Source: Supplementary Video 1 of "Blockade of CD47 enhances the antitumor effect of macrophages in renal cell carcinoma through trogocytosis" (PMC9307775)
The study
The authors co-culture human macrophages, grown from blood monocytes of healthy donors, with human renal cell carcinoma lines, and test how an antibody that blocks CD47 on the tumor cells (IMC-002, an IgG4) affects what the macrophages do. CD47 is the ligand of the macrophage receptor SIRPα.

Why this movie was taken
To watch single macrophages and Caki-1 carcinoma cells together in fibronectin-coated hydrogel microwells (85 × 50 µm, 1-3 cells per well). Four wells, one per row: a (top two rows), IgG4 isotype control; b (bottom two rows), IMC-002. Columns: bright field, Caki-1 (red, CellTrace dye), macrophage (green, CellTrace dye), merge. The dyes label whole cells and are not activity reporters. Filming began about 1 h after the cells were added. The printed clock runs from 00:00 to 04:00 (hours:minutes). The supplement says confocal, the methods epifluorescence with a 40× objective. Scale bar 10 µm, as given for the matching figure.

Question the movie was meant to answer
How do macrophages and Caki-1 cells behave towards each other over 4 h, and does this differ between control antibody and IMC-002?

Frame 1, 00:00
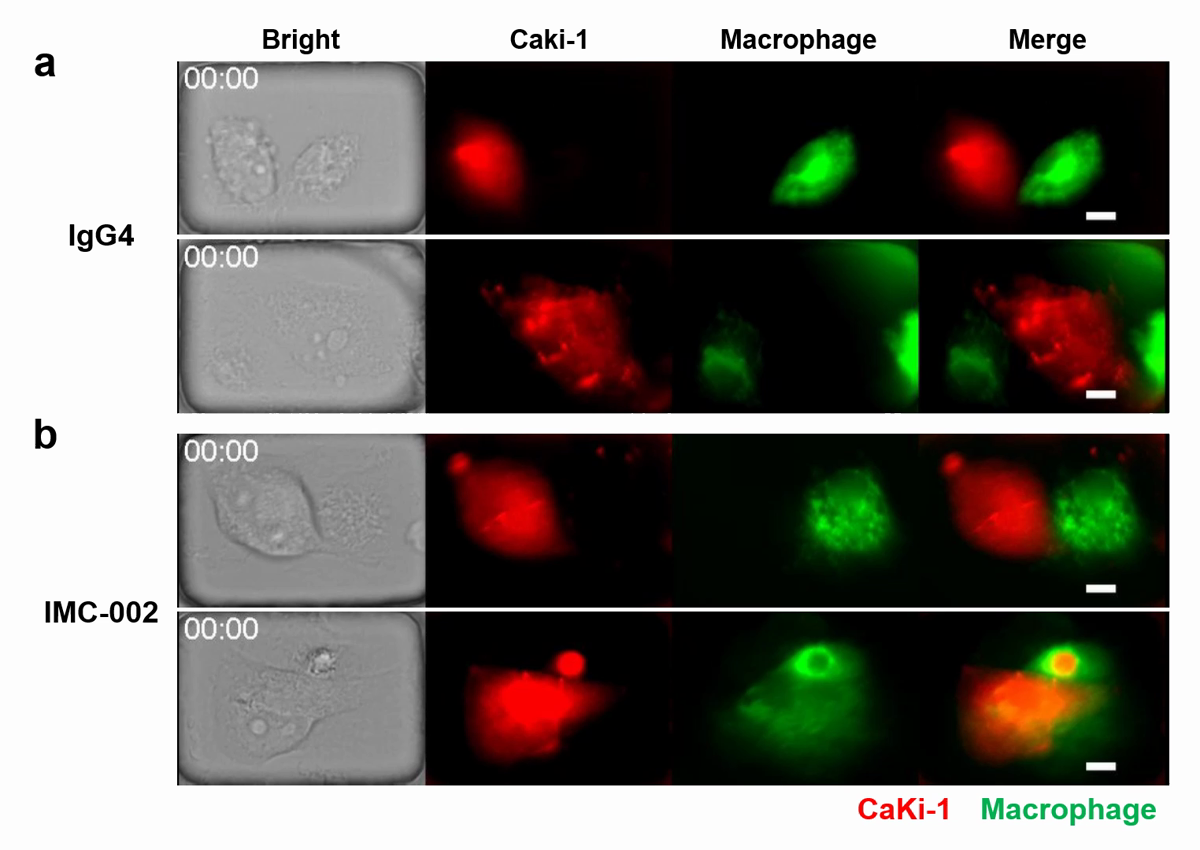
Each well tests whether a macrophage that touches a carcinoma cell will eat it. Macrophages probe their neighbours, and engulfment depends on the balance between "eat-me" cues, such as exposed calreticulin, phosphatidylserine or bound antibody, and restraint. CD47 on the tumor cell supplies the restraint: it engages SIRPα, which recruits SHP-1/2 phosphatases and dampens the actomyosin machinery that builds a phagocytic cup. IMC-002 should lift that brake. As an IgG4, it probably adds only a modest Fc-receptor stimulus, and the isotype control leaves the brake intact.

The cells have already had about an hour together. In one control well the macrophage lies alongside an intact Caki-1 cell, and in the other a small, dim macrophage sits apart from a spread Caki-1 cell. In the first IMC-002 well a granular macrophage abuts a large Caki-1 cell, which carries a small bleb-like body at its far end.

The second IMC-002 well is further along. Macrophage dye forms a closed ring around a round, Caki-1-dyed body roughly 10 µm wide, refractile in bright field, which suggests a phagosome formed before filming. Its cargo may be a fragment or a dying cell. The large Caki-1 cell beside it overlaps the macrophage, but in projected fluorescence that could mean stacking rather than uptake.

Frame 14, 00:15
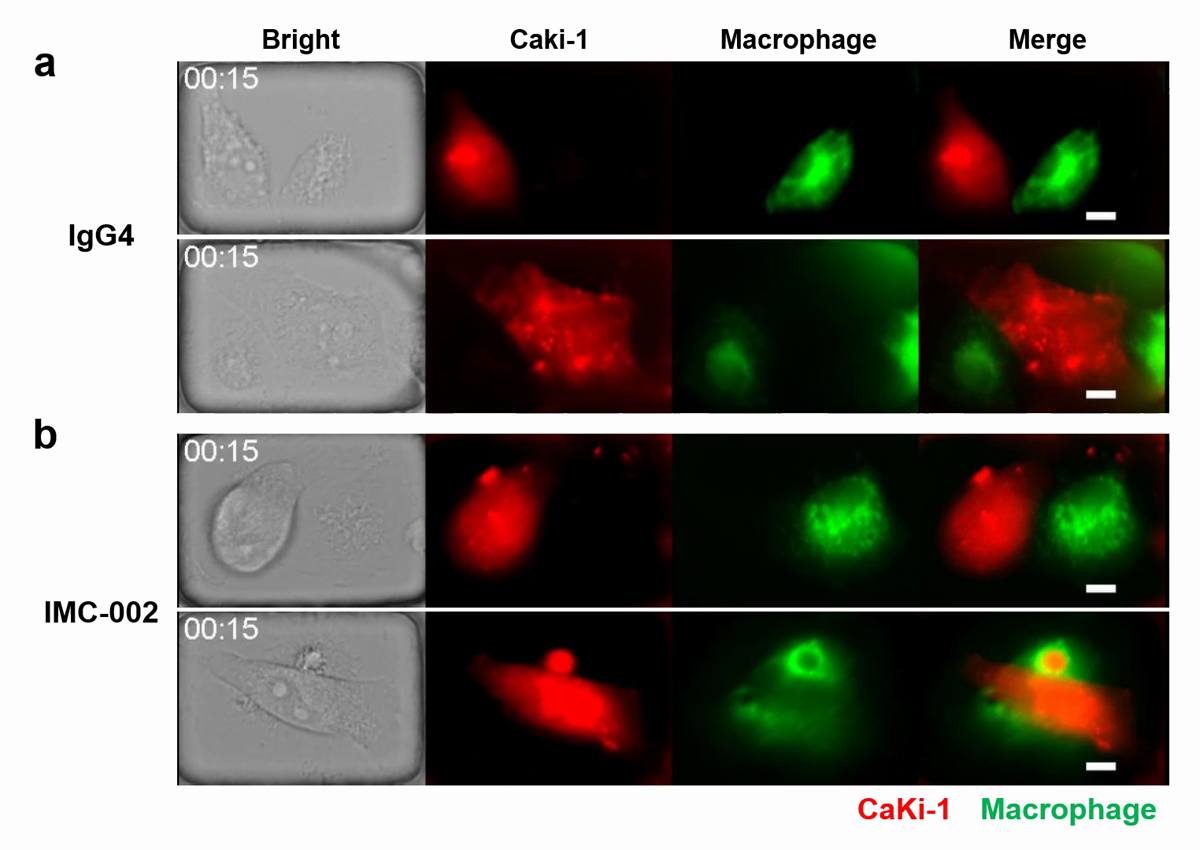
In all four wells the carcinoma cells are doing most of the moving, and no new engulfment begins. In the first IMC-002 well, the Caki-1 cell withdraws the tapered end that reached the macrophage within about 5 min, opening a gap, then spreads a thin lamella from its upper end. This looks like rear retraction and repolarization, probably driven by actomyosin contraction and adhesion turnover on fibronectin. The macrophage stays put, so CD47 blockade does not by itself secure a lasting contact.

In the second IMC-002 well, the large Caki-1 cell changes from a broad wedge to a spindle reaching past the macrophage at both ends. That active reshaping favours stacking over uptake. The macrophage's ring still encloses its round cargo, whose size and dye are little changed, as expected for a retained phagosome with no obvious digestion yet.

Among controls, one Caki-1 cell elongates along the well wall and the other extends a broad sheet; neither macrophage forms a cup.

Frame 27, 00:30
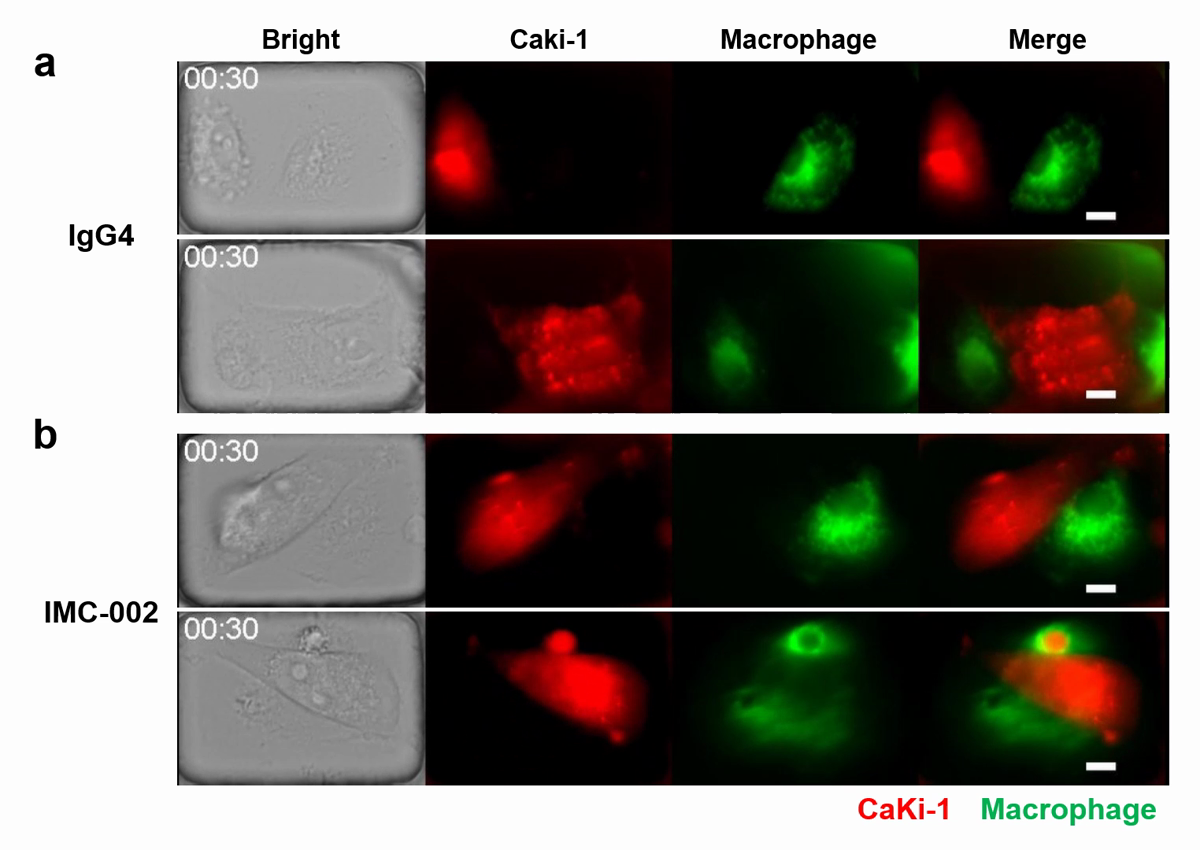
No carcinoma cell is being engulfed yet; all four keep crawling or pulling, and that motion decides which contacts last. In the first control well, the Caki-1 cell moves away from the macrophage to the well wall within about 10 min, opening a clear gap; the macrophage ruffles and slightly widens its edge. In the other, the Caki-1 sheet draws in its upper side into a concave edge between anchored corners, consistent with contractile tension, while the dim macrophage at its flank forms no visible cup.

In the first IMC-002 well, the Caki-1 lamella lengthens past the macrophage and narrows the earlier gap to about 3 µm. From 00:25 faint Caki-1-dyed specks brighten over the macrophage's tumor-facing margin, perhaps membrane shed or tugged from the tumor cell. The macrophage's dye gathers away from a dim oval, perhaps its nucleus.

In the second, the Caki-1 cell thins its tail into a fine strand tipped by a dyed bead and broadens its opposite end, as a migrating cell would. This further supports stacking. The macrophage's ring and cargo persist, without clear digestion.

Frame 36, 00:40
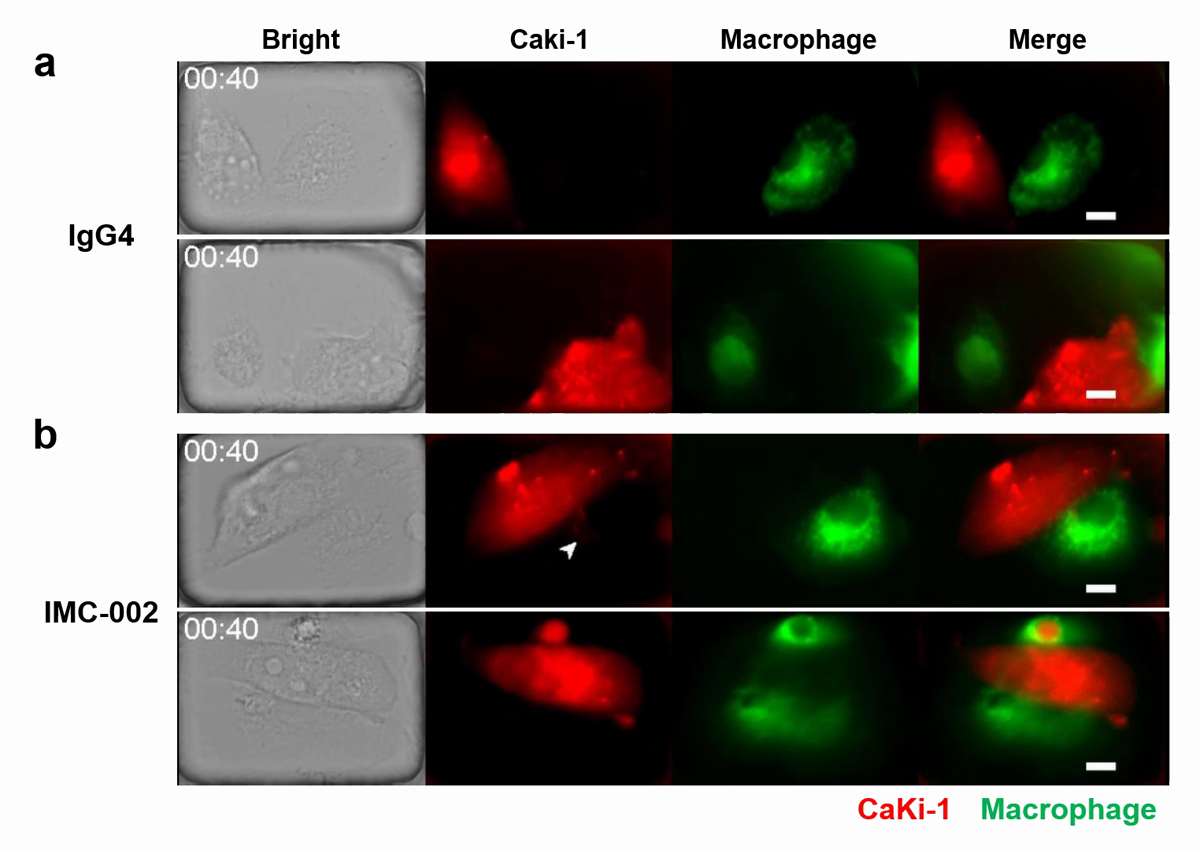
The carcinoma cells still make and break the contacts, now in opposite directions in the two controls. In the first, the Caki-1 cell spreads back from the wall while the macrophage's facing edge advances about 2 µm, narrowing their gap from roughly 12 to 5 µm; this control macrophage is not wholly inert. In the second, the Caki-1 sheet collapses away from the macrophage within about 5 min, then retracts more slowly into the opposite corner. That fits contractile tension overcoming its adhesions; the macrophage stays put, so its passivity costs it the contact.

In the first IMC-002 well, the tumor cell meets the macrophage again, and by 00:35 faint Caki-1 dye spreads several micrometers over the macrophage's tumor-facing cytoplasm (the authors' arrowhead). In its first 20 min this macrophage, about as bright in its own dye, showed almost none, so bleed-through is unlikely. Membrane bitten off the tumor cell (trogocytosis) would fit, but so would a thin tumor process or retraction fibre lying over the macrophage.

In the second, the Caki-1 cell refills its thinned end, so my reading of that end as a migrating cell's tail was premature. The macrophage's ring and cargo shift together, supporting enclosure.

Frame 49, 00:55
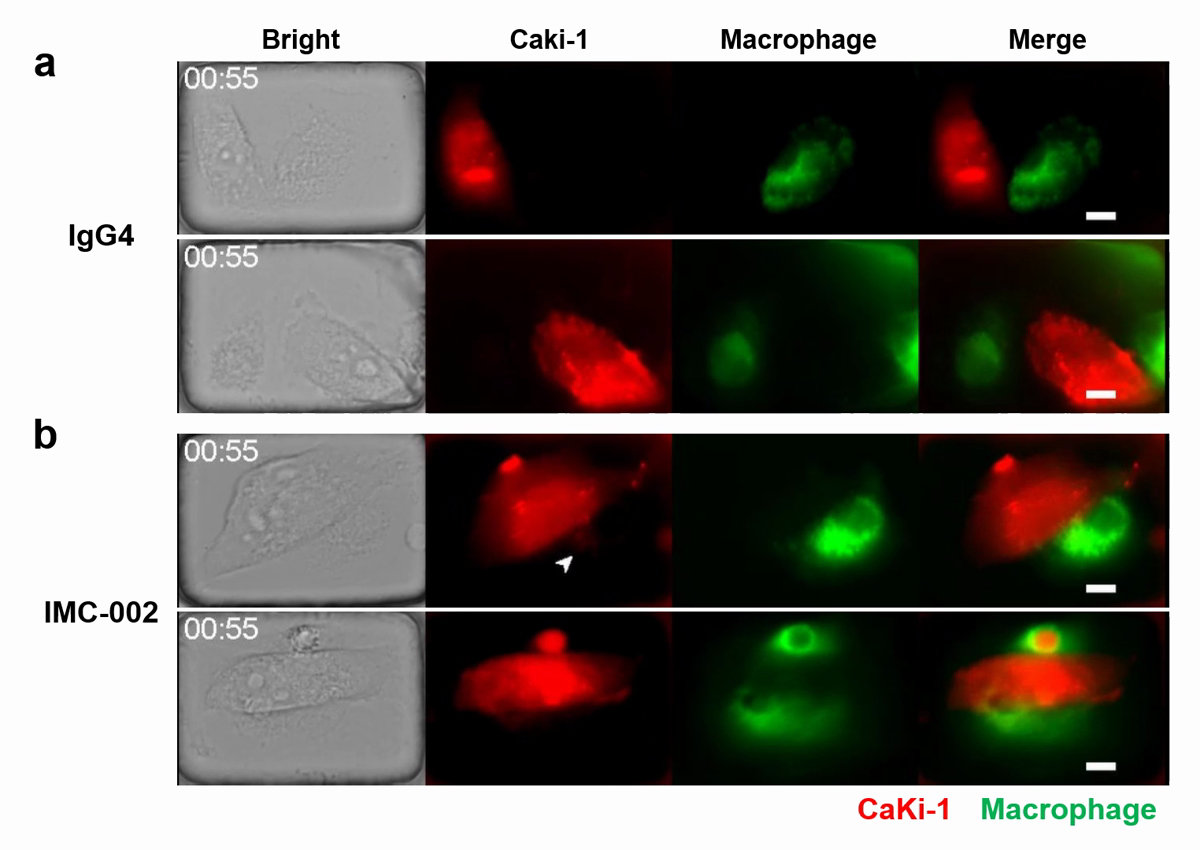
No macrophage has begun a new engulfment, and the carcinoma cells continue to cycle between contraction and spreading. In the second control well, the Caki-1 cell completes its retraction into a compact oval by 00:45, then pushes a thin, scalloped lamella back toward the macrophage's side over the next 10 min. Its earlier collapse was therefore reversible, probably adhesion release followed by renewed actin-driven protrusion, and not injury. The macrophage remains out of contact. In the first control, the macrophage keeps widening toward its tumor cell, whose tip now nearly touches it.

In the first IMC-002 well, the Caki-1 cell narrows its lamella beyond the macrophage into a beaded strand. The Caki-1 signal at the arrowhead lasts and by 00:50 includes brighter grains within the macrophage's outline. Twenty minutes' persistence makes a fleeting filopodium unlikely, but an attached tether or retraction fibre remains possible. The macrophage's dye-rich cytoplasm lies beside its dim oval and shows no clear polarization toward the tumor cell, and there is no cup.

In the second, the Caki-1 cell's terminal bead separates from the visible cell edge, then disappears by 00:55; reabsorption, loss and defocus are all possible. The neighbouring ring and cargo persist.

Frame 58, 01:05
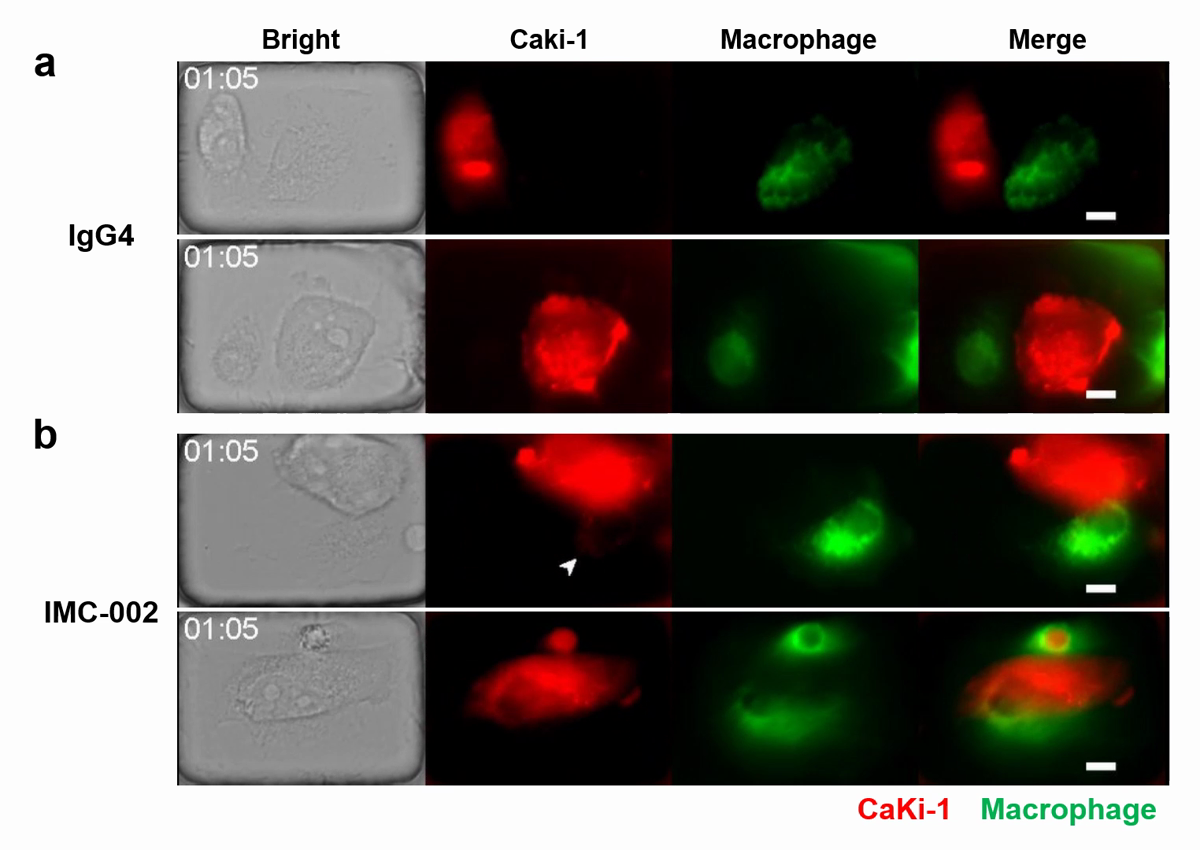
The tumor cell in the first IMC-002 well abruptly changes its grip, and what lies over the macrophage changes how I read the contact. Between 01:00 and 01:05 the Caki-1 cell releases the tapered end that lay far from the macrophage and hauls its body about 20 µm across the well, becoming a compact, brighter cell against the wall beside the macrophage. It does not leave: the margins of the two cells still meet. The macrophage does not follow or form a cup.

Caki-1 dye remains by the arrowhead, overlying the macrophage's cytoplasm and skirting its dim oval although the tumor cell's bulk has shifted. My earlier thought of a process or tether from the tumor cell is weaker: at least part of this signal stays with the macrophage, as a bite of tumor membrane (trogocytosis) would. An adherent retraction fibre could look the same. The tumor cell as a whole is not engulfed.

Among controls, one Caki-1 cell narrows against the wall and widens its gap. The other releases the corner and advances toward its macrophage, its rear dye bunching as though adhesions were being dragged free.

In the second IMC-002 well, the ring and cargo persist without clear digestion.

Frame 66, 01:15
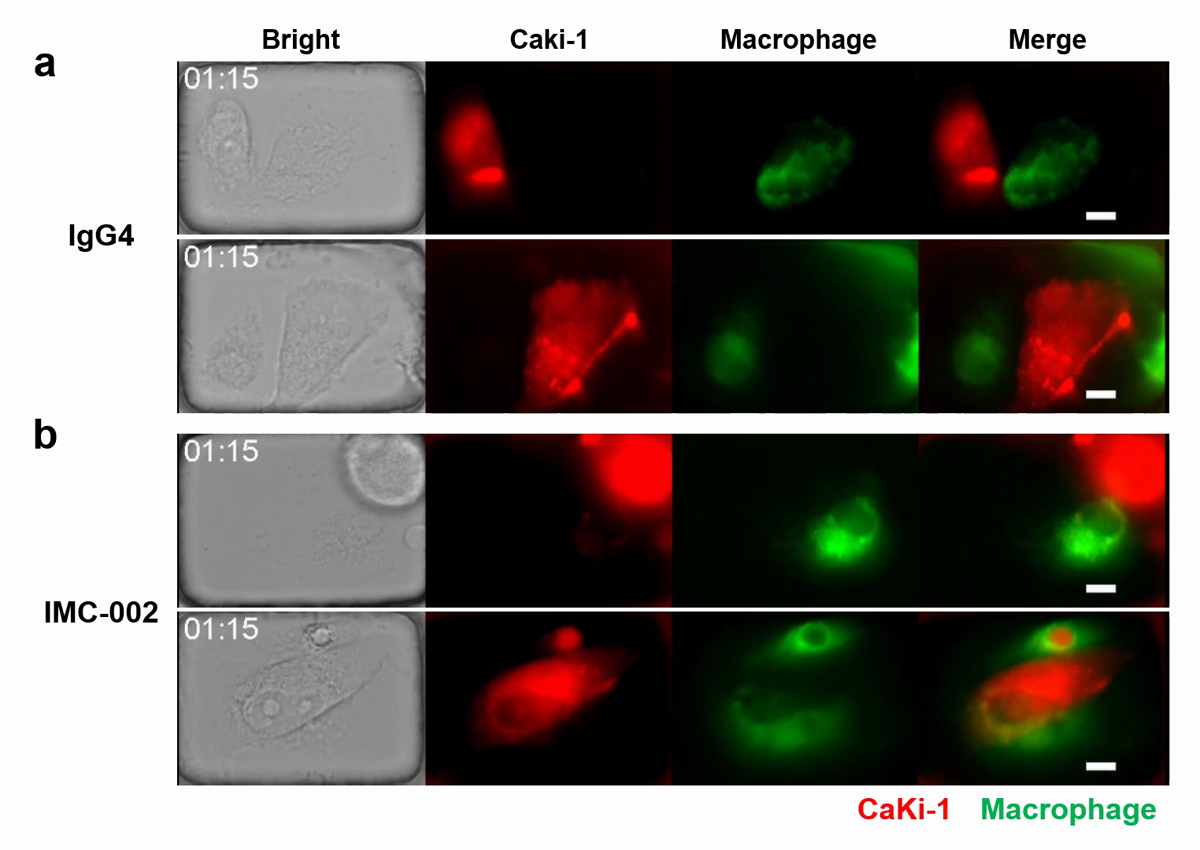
The tumor cell in the first IMC-002 well rounds up beside the macrophage. Between 01:05 and 01:10 the Caki-1 cell gives up its spread shape and becomes a smooth, refractile sphere in the well corner, still overlapping the macrophage's upper margin, then holds that shape to 01:15. Rounding this fast needs adhesion release plus cortical contraction. Mitotic entry is a good candidate, and the smooth, unblebbed outline argues against apoptosis, but simple detachment is possible; a division would settle it. The macrophage makes no cup around this loosely held neighbor. The Caki-1 dye on it stays, now grouped on both sides of its dim oval, although the tumor cell's bulk has moved again. That weakens the tether idea and fits retained membrane, though glow from the bright sphere adds to it.

In the second control, the Caki-1 cell flattens into an angular sheet whose rear edge is a straight, dye-rich strand between two anchors, suggesting tension. It gains little ground on its macrophage, which stays passive. In the first, the Caki-1 cell swings its lower end toward the macrophage, which spreads a lamella to meet it; they nearly touch.

In the second IMC-002 well, the Caki-1 cell tapers one end again; the ring and cargo persist.

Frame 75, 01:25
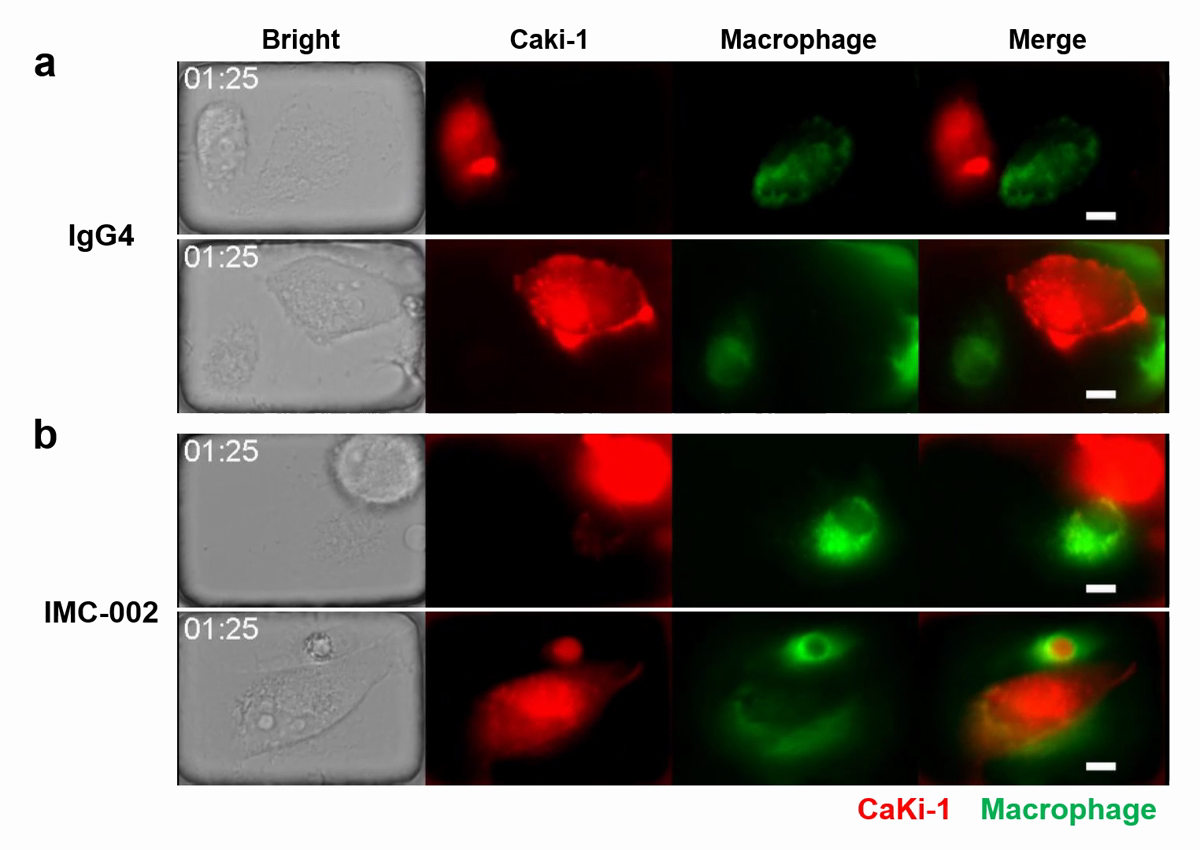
The second control Caki-1 cell releases one of its two anchors, supporting the earlier inference that its straight edge was under tension. Between 01:15 and 01:20 its lower end snaps upward while the other corner, still joined by a dye-rich strand, holds. Over the next 5 min the cell spreads a scalloped margin along the opposite side. Selective adhesion release, actomyosin recoil and renewed actin-driven protrusion would explain this sequence. The move carries it away from its macrophage, which neither follows nor forms a cup. In the first control, the Caki-1 cell slightly withdraws its lower end, reopening a narrow gap.

In the first IMC-002 well, the Caki-1 cell stays round and smooth without dividing or blebbing; mitosis remains possible but unproven. Faint Caki-1 dye persists over the macrophage, still compatible with retained membrane, though glow from the bright sphere complicates it.

In the second, the Caki-1 cell draws one end into a thin process and extends the other toward the well edge, further evidence that it is not engulfed. The ring and cargo persist without clear digestion.

